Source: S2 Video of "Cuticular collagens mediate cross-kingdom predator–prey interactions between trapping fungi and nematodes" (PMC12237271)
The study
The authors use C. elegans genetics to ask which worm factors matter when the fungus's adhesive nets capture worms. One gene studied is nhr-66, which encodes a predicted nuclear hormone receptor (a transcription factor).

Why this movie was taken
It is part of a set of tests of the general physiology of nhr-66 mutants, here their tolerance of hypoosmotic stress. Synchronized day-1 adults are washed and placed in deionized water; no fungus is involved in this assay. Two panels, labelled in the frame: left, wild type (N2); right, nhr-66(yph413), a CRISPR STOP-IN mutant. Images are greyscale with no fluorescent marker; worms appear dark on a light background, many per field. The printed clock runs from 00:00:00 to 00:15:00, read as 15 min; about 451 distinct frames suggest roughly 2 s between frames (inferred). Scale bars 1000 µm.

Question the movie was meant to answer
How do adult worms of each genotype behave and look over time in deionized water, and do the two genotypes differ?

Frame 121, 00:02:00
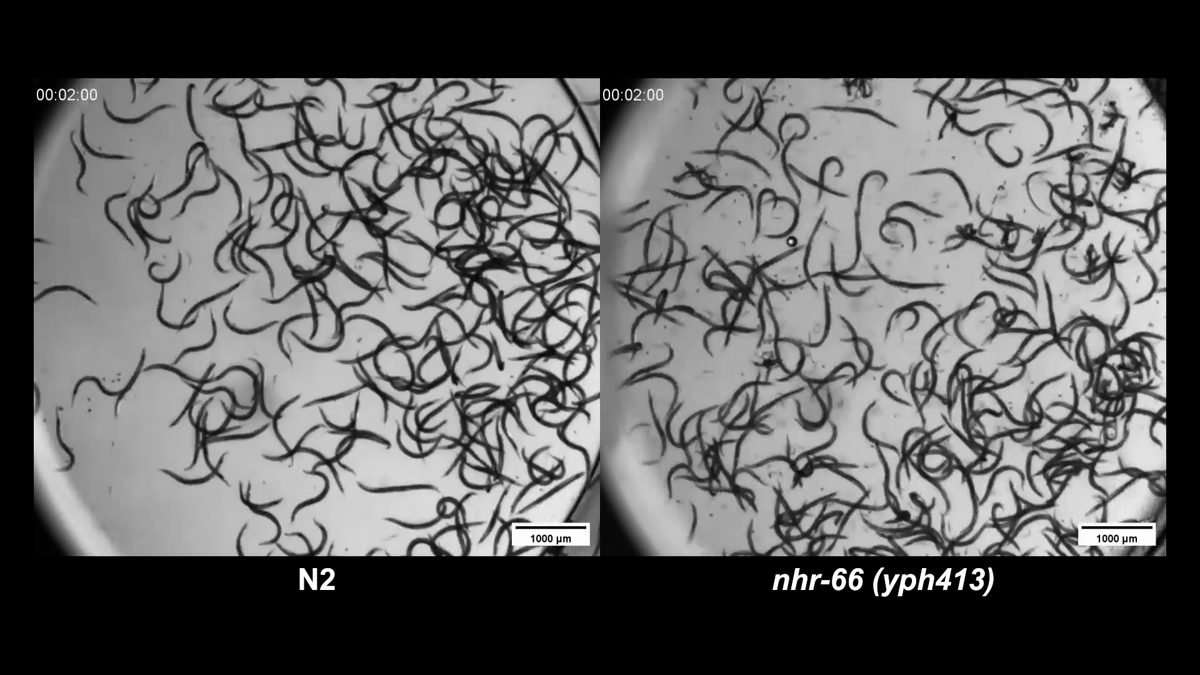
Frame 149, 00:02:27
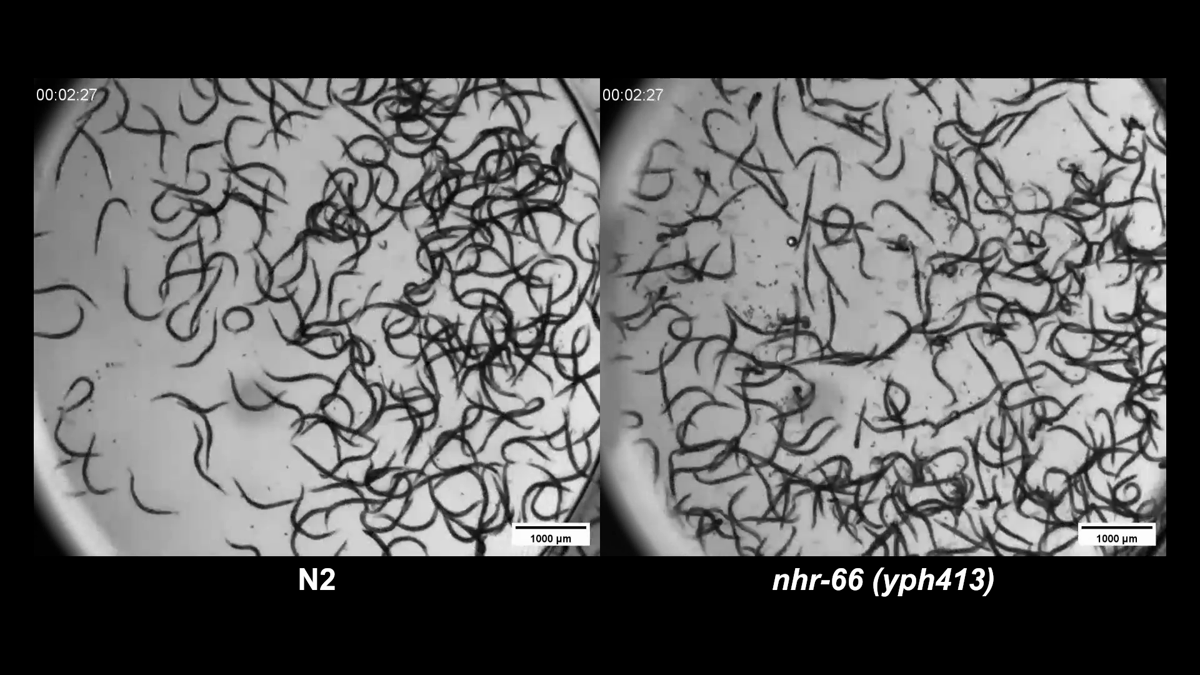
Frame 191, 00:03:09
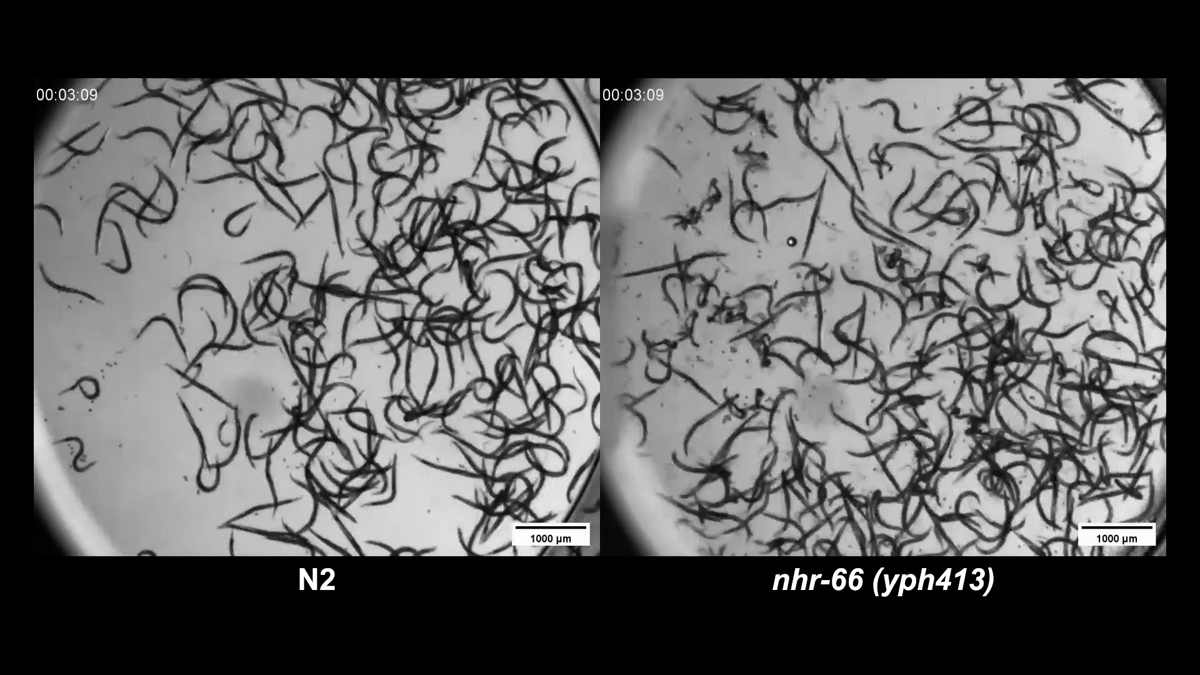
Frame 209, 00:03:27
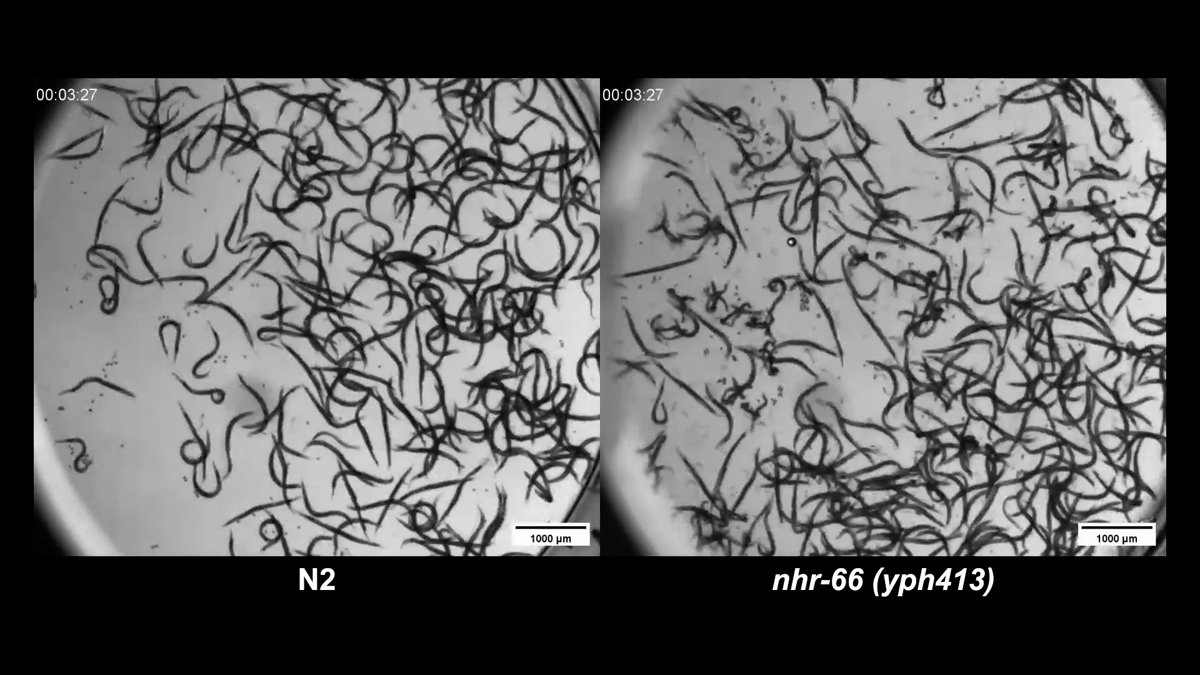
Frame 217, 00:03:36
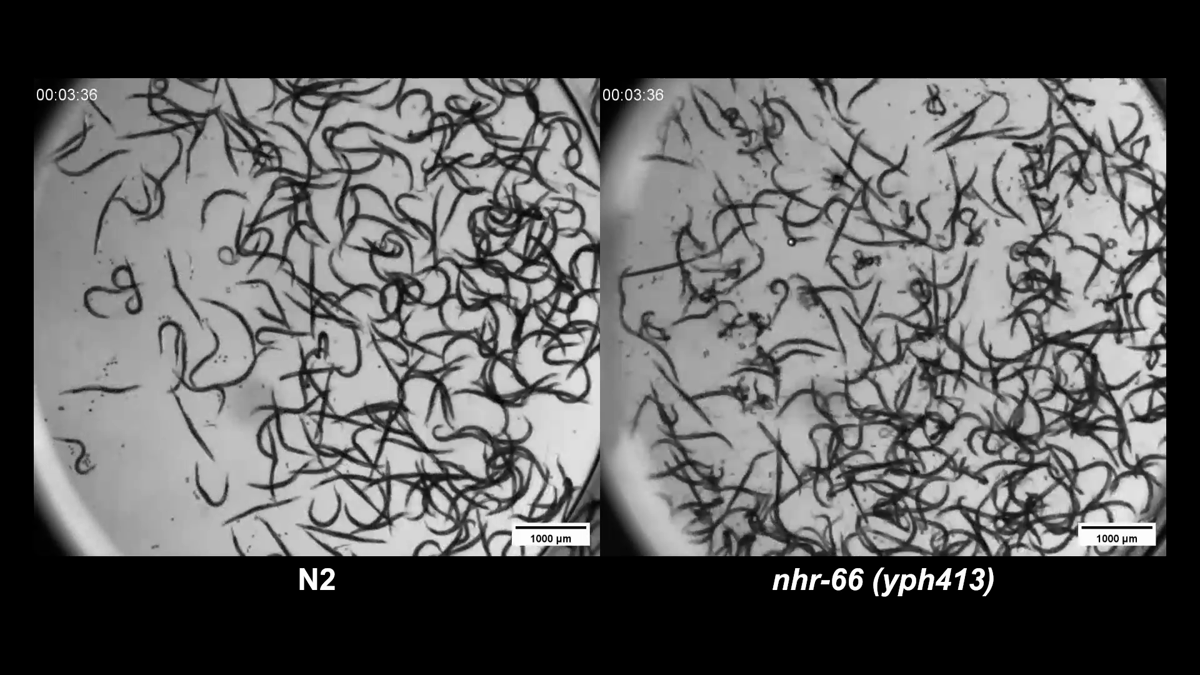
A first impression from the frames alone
Nhr-66 mutants collapse about three minutes before wild type and in much larger numbers, by the same visible sequence. Frames: the first ragged, folded mutant appears at about 01:34 and roughly a dozen lie on the clearer side by 03:09; the first visible wild-type collapse is at about 04:56. By 15:00 folded bodies fill much of the mutant dish, while wild-type ones form small groups. Established: other hypoosmotically sensitive worms become rod-like and then eviscerate. Inference: losing NHR-66 shifts the timing and frequency of a shared failure, as expected if it lowers osmotic tolerance through a weaker barrier or poorer water excretion. The mutants were not counted and are more crowded.

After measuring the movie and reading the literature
Worms lacking nhr-66 burst sooner in pure water
In one dish of each type, nematodes lacking the gene regulator NHR-66 began bursting in pure water about three and a half minutes before normal worms and in larger numbers, which the source paper already plots and explains as a likely weaker skin.

The movie has one dish per genotype and no isotonic or rescue dish, so by itself it cannot assign the cause. What it shows is nevertheless clear. I shuffled equal-area tiles from both dishes and counted ragged, collapsed bodies before unmasking them. Neither genotype had any at frame 31. At 03:36 there were 0 in six wild-type tiles and 15 in six mutant tiles; at about 07:39, 1 and 30. Near the end the counts were 13 and 31, a weaker difference (p = 0.089) because wild type had begun to fail too. Tiles sample one dish each, so this is a count per area, not a population estimate.

An earlier score of isolated objects agreed at 3-4.3 minutes, 0 of 30 against 11 of 30, but gave 4 and 4 in the last window. That result goes against the reader's late excess. Mutant bodies by then lie in clumps that such a sample omits, and some crops revealed their dish, so I trust the tiles more.

The first clear mutant failure is at about 01:24 and the first wild-type one at about 04:55. This gap of about 3.5 minutes compares one event with one event. Crowding is a poor explanation for the early difference: the two fields had equal dark coverage, about 0.30, at frames 161 and 201. It does differ later.

Both dishes contain stiff straight worms, loose particles and ragged bodies. A common course is likely, but I followed no worm through it.

The source paper reports all the essentials. Fig 5C plots about 45% of mutants exploded by 5 minutes and 60% by 10, wild type within a few percent, and a rescue strain near 10%. The text cites this movie and proposes a weakened cuticle after loss of collagen expression. Lower tolerance is therefore well supported; the weaker cuticle is a likely inference; defective water excretion, proposed for the similar fmo-4 mutants, is not excluded.

Two mismatches with the plot matter. It has about 11% of mutants exploded at time zero, whereas I found no clear collapse in the first minute; and wild-type failures at the end of the movie, 4 of 30 isolated objects, look more common than the plotted few percent. My objects are not a random sample of worms, and the filmed dish is far denser than the counted wells. Worms are also washed twice in deionized water before the assay, so the clock need not start at first contact. The lag is not a biological constant. The finding is real and already published with its movie.

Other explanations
1. Crowding or tangling: about 3% as whole cause. For: mutant dish fuller late. Against: similar whole-field coverage at frames 161-201, and the paper's wells of 30-50 worms.
2. Different earlier water contact or washing: about 5% as whole cause, but quite able to shift the 3.5-min lag. For: the methods wash worms twice in deionized water, and the plotted mutant curve starts near 11%. Against: replicates and rescue; in this movie neither dish had a clear collapse in 6 tiles at frame 31.
3. Poorer water excretion as the main mechanism: about 15%. fmo-4 worms show the same rod-then-burst course; not tested in the passages read.
4. Coils or overlaps misread as burst: below 2% as whole cause; the tile score gave 0 of 12 positive tiles at frame 31.

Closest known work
PMC12237271 (opened): same mutant, assay, movie and result, with counts and rescue. Left over: only the first-event times inside the first 5-min sampling interval.
PMC4874355 (opened, passages): fmo-4 mutants in distilled water stop, become rod-like and eviscerate; same course, different gene, water clearance proposed.
PMC4423366 (opened; no hypotonic rupture passage returned): cuticle integrity, not a match.
PMC9635657 and PMC10233720 (abstracts in search only): related cuticle work.

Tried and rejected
Compact-object fraction: same direction but mixes in loops and crossings. Small-particle counts: wild type reaches about 49 per frame, mutant peaks near 34 then falls; crowding hides particles, so no genotype claim. Dark-pixel persistence: not a death score because neighbours push bodies; late values do not favour the mutant. Skeleton ends and branches: follow crowding. Isolated-object score: kept, but late clumps leave the sample and masking was imperfect, so it was repeated with whole tiles.

